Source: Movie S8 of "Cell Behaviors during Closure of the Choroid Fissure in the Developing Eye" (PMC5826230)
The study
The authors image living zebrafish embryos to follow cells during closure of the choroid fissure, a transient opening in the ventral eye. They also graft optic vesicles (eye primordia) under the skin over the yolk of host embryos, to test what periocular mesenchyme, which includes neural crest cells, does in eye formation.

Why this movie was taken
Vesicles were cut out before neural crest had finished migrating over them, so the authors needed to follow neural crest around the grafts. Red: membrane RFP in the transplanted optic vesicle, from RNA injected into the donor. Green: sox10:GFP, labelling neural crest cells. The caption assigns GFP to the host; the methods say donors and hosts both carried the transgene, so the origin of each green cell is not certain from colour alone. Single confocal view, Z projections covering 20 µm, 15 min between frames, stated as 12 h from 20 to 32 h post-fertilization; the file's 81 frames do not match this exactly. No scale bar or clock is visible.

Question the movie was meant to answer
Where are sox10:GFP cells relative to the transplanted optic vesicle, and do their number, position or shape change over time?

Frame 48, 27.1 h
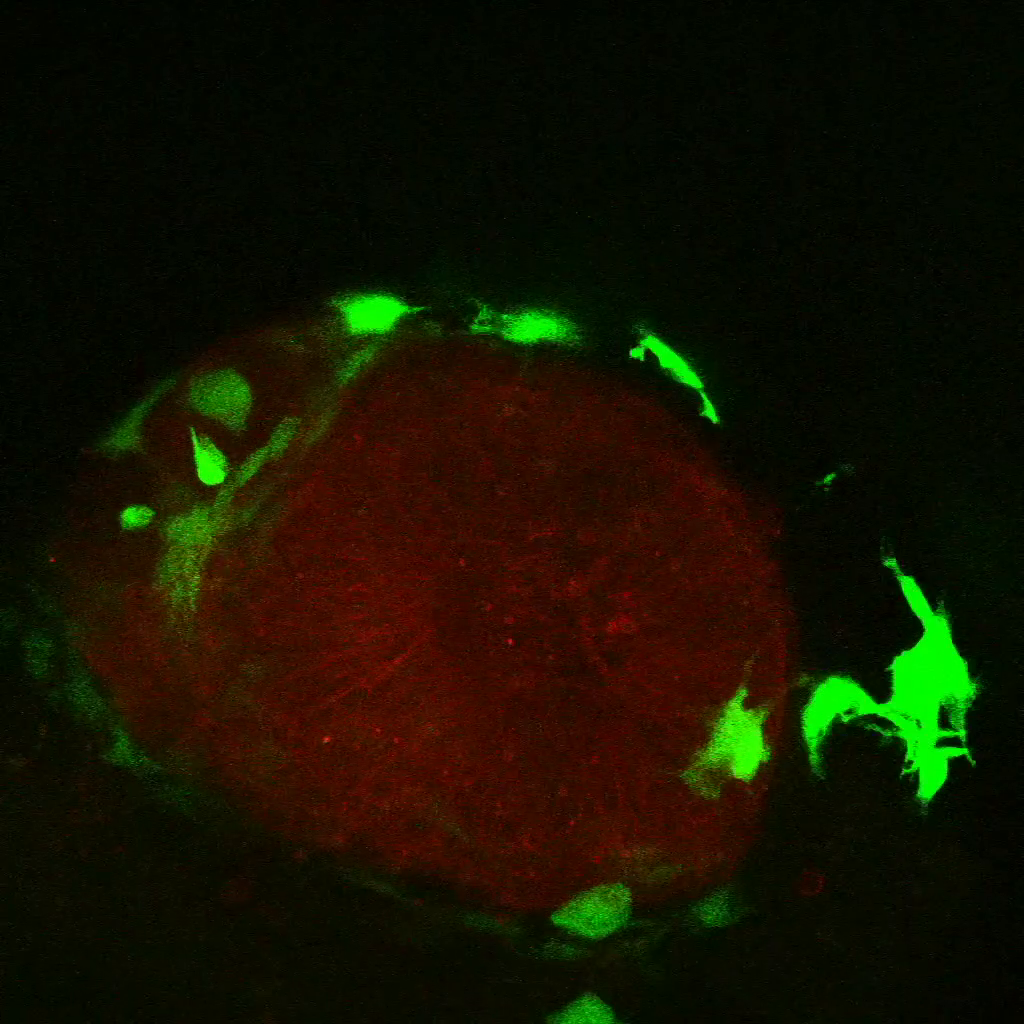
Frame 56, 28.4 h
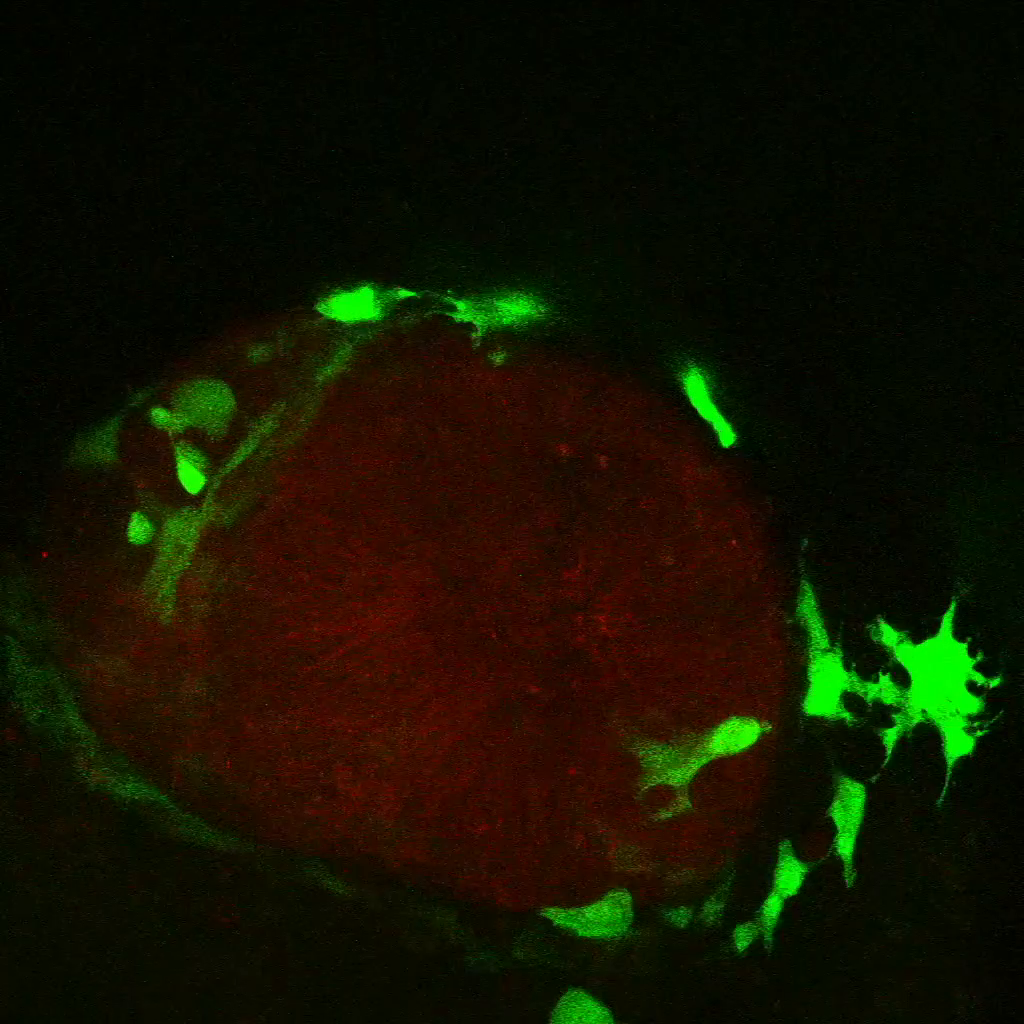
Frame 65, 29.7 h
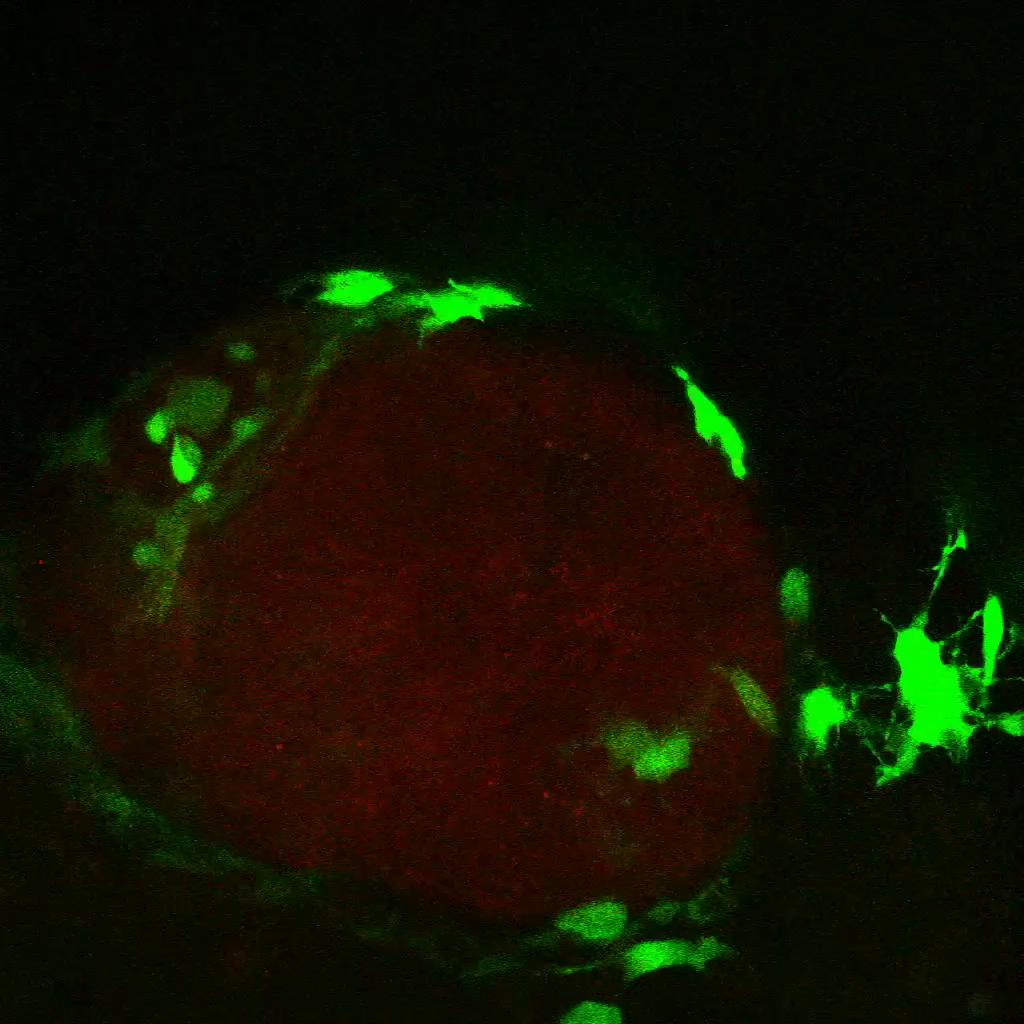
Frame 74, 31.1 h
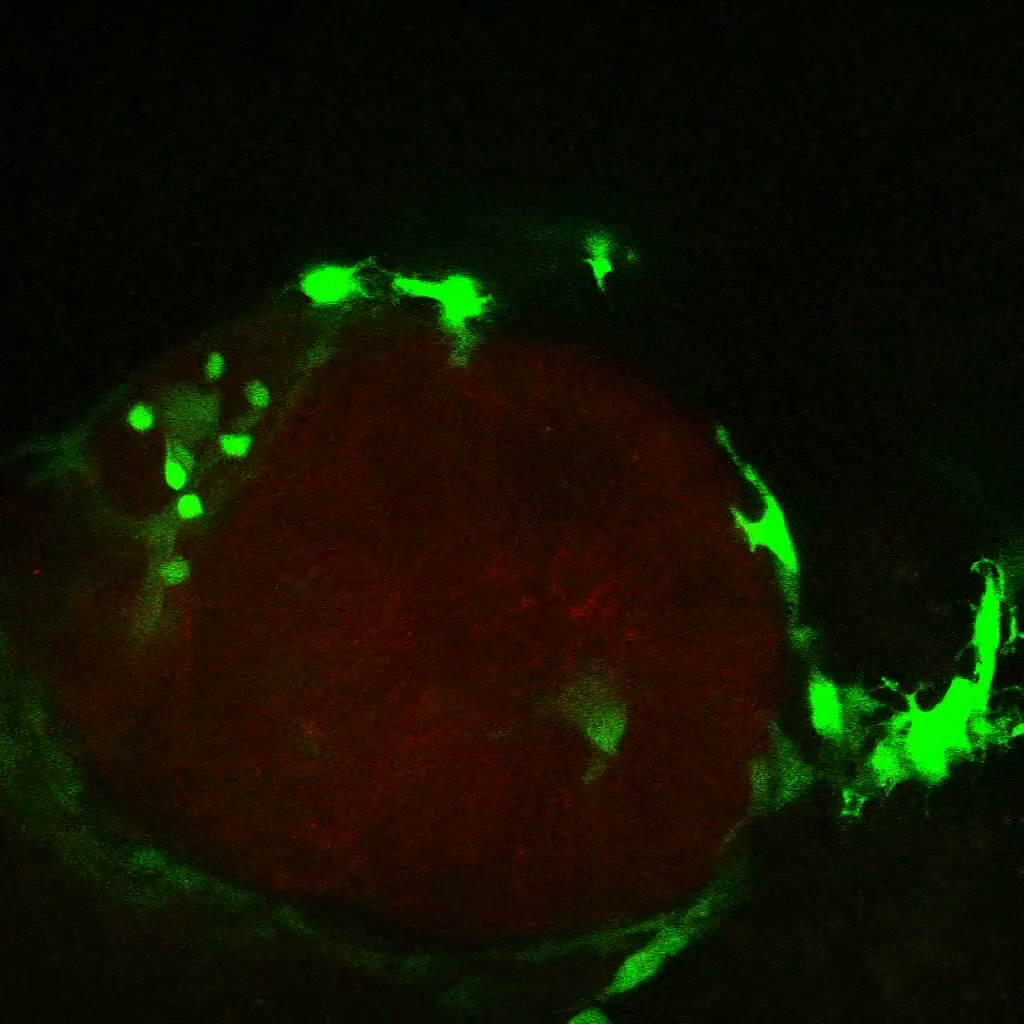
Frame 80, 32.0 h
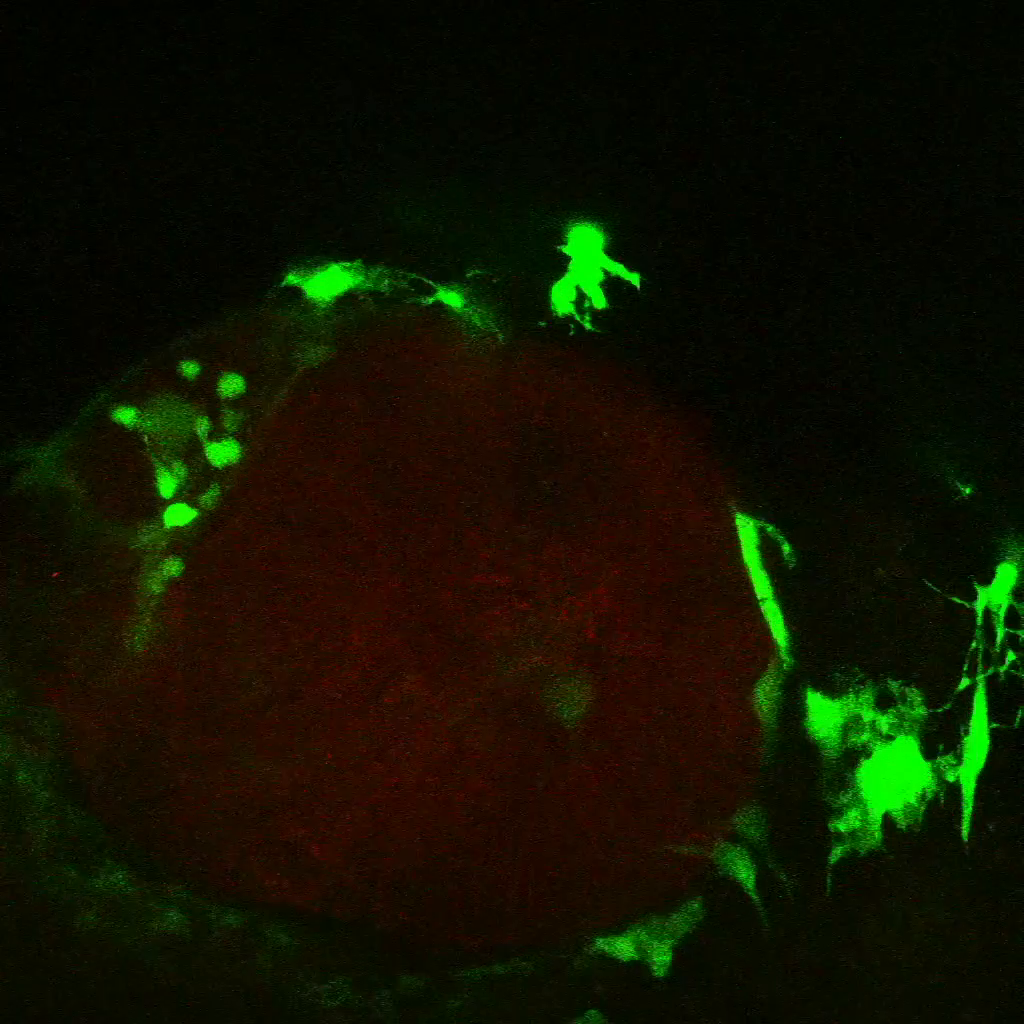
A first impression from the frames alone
Compact, brightening sox10:GFP cells accumulate in the lobe, some with short processes. Frames: a few compact GFP bodies at about 28.4 h become about eight or nine by 32.0 h. They stay bright while the membrane RFP around them falls. A flask-shaped cell with a fine process persists from about 21 h. Knowledge: sox10:GFP marks microvillous sensory neurons in the normal zebrafish nose at about this age (PMC3601810), and their origin is disputed (PMC5749950). Inference: an ectopic olfactory placode may be making these neurons over the yolk, away from the head, which would be a natural test of their origin.

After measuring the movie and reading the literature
Neuron-like cells light up in grafted nose tissue
In one fish embryo, tissue beside an eye rudiment grafted onto the yolk, probably nose-forming tissue carried along by accident, gains about five small bright cells that resemble sensory neurons reported in the normal embryonic nose, but their identity and origin were not tested and a second graft did not show the build-up.

In one graft (S8), compact sox10:GFP bodies in the lobe beside the retina rise from 3 clear ones at frame 56 to 7 clear plus 1-3 small or dim ones at frame 80; a fixed detector averages 3.0 in frames 58-62 and 7.3 in 75-80. Five bodies were followed from dim to bright, each on its own schedule, while mean lobe green stays flat and a large neighbouring ball fades. That excludes a change of gain. The loss of membrane RFP is graft-wide and carries no information.

Three things count against a firm reading. The same detector finds no accumulation in the sister graft S7, only 0-1 bodies at each sampled frame, although one or two are visible by eye late. Only 1 of 8 bodies at frame 80 has a clear fine process, with up to two more possible. And the ball, crescent and cleft strip fade in the same frames, so a shift of the 20 µm slab probably contributes. No marker, full stack or single-sided GFP graft exists, so identity, true number and origin cannot be tested here.

The lobe is not named in the S8 caption. The S7 caption says the olfactory placode was transplanted too. In the normal nose, sox10:eGFP cells raise their GFP and become teardrop-shaped from about 24 hpf, and are TRPC2-positive microvillous neurons by 53 hpf; 8-10 are present per epithelium at 36 hpf. The graft agrees in brightening and number, and in shape for one cell. I favour sensory neurons forming in a co-grafted placode (about 55%). Entry of already bright cells is the chief rival; other neural crest derivatives and dying cells follow.

The timing needs correction. Figure S1H labels what looks like frame 1 as 22 hpf, so with 15 min per frame the rise spans about 36-42 hpf. That is later than the first normal cells but within the reported ingression to at least day 2.

It is not a natural test of origin. Donors and hosts both carried the transgene, neural crest was already on the vesicle at surgery, and placodal cells may switch on the reporter. Two bodies brightening in the cleft strip and one S7 cell apparently leaving it are leads only.

The paper's text, Figures 3, S1 and S2 do not describe these cells, and eight searches found no such graft. The setting is new; the event is known.

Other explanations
1. Already bright cells entered the 20 µm slab as the graft grew or tilted (30% as the main cause; probably contributes). For: ball, crescent and cleft strip fade in the same frames; S7 bodies come and go within a few frames. Against: staggered onsets over frames 52-66, gradual rises, two of the five inside the cleft strip already in view. Not excludable from one projection.

2. Other sox10:GFP neural crest cells: olfactory glia, pigment precursors, nasal mesenchyme (20%). For: a GFP strip lines the cleft, two bodies brighten in it, and most bodies have no clear process. Against: the incoming host cells, which the authors think may be melanoblasts, are large and branched, unlike these.

3. Dying or engulfed cells (10%). For: small, rounded, bright, mostly without processes. Against: no fragmentation seen and persistence of 15-29 frames. No death label; the large ball could itself be a dying or abnormal cell.

4. Gain, bleaching or display artefact (2%). Against: flat mean and slightly falling median green, neighbours changing in opposite directions.

5. The lobe is partly forebrain (compatible with the above). In S7 a bright red band separates the large left lobe from the triangular region that holds the late bodies.

Rival 1 can coexist with identity readings, so figures do not sum to 100.

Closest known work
Nearest, opened: PMC3601810. In the intact nose, sox10:eGFP cells ingress from about 24 hpf, raise GFP, turn teardrop-shaped and become TRPC2-positive microvillous neurons; neural crest origin argued by photoconversion and ablation. Same: reporter type, brightening, small bright cells. Different: in the head, with markers, not a graft.

Opened: PMC5749950. 8-9.8 sox10:eGFP cells per epithelium at 36 hpf; backtracking and photoconversion give a preplacodal origin, and reporter expression is treated as ectopic. Same: similar number. Different: in situ, other transgene.

Opened: PMC5826230 (source). Same movies; co-transplanted placode stated for S7, neurons not described.

Search results only, not opened: PMC3608243 (commentary on the 2013 paper), PMC9746709 (review), PMC6099236 and PMC3711043 (olfactory glia). Eight searches found no report of these cells in a yolk graft.

Left as new: only the setting, in one graft: such cells appearing in tissue on the yolk, away from the head.

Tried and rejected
Same detector on S7: no accumulation (0-1 at every sampled frame), which counts against a general effect. The detector also misses some bodies seen by eye there, so its zero is not absence.

Global gain or focus change: flat mean, slightly falling median, ball fading. RFP loss as lobe-specific: retina loses it too. Red channel to ask whether bodies have donor membrane: dim late, and rims round bright green look like colour-compression artefact.

Backward nearest-neighbour tracking of the cleft-upper body before about frame 60 locks onto the strip; its 'first frame 1' is spurious. Half-maximum area as a focus test is confused by touching neighbours and does not separate brightening from entry in z. The lower-left body at frames 66-72: two dim bodies lie side by side and I could not say which persists.

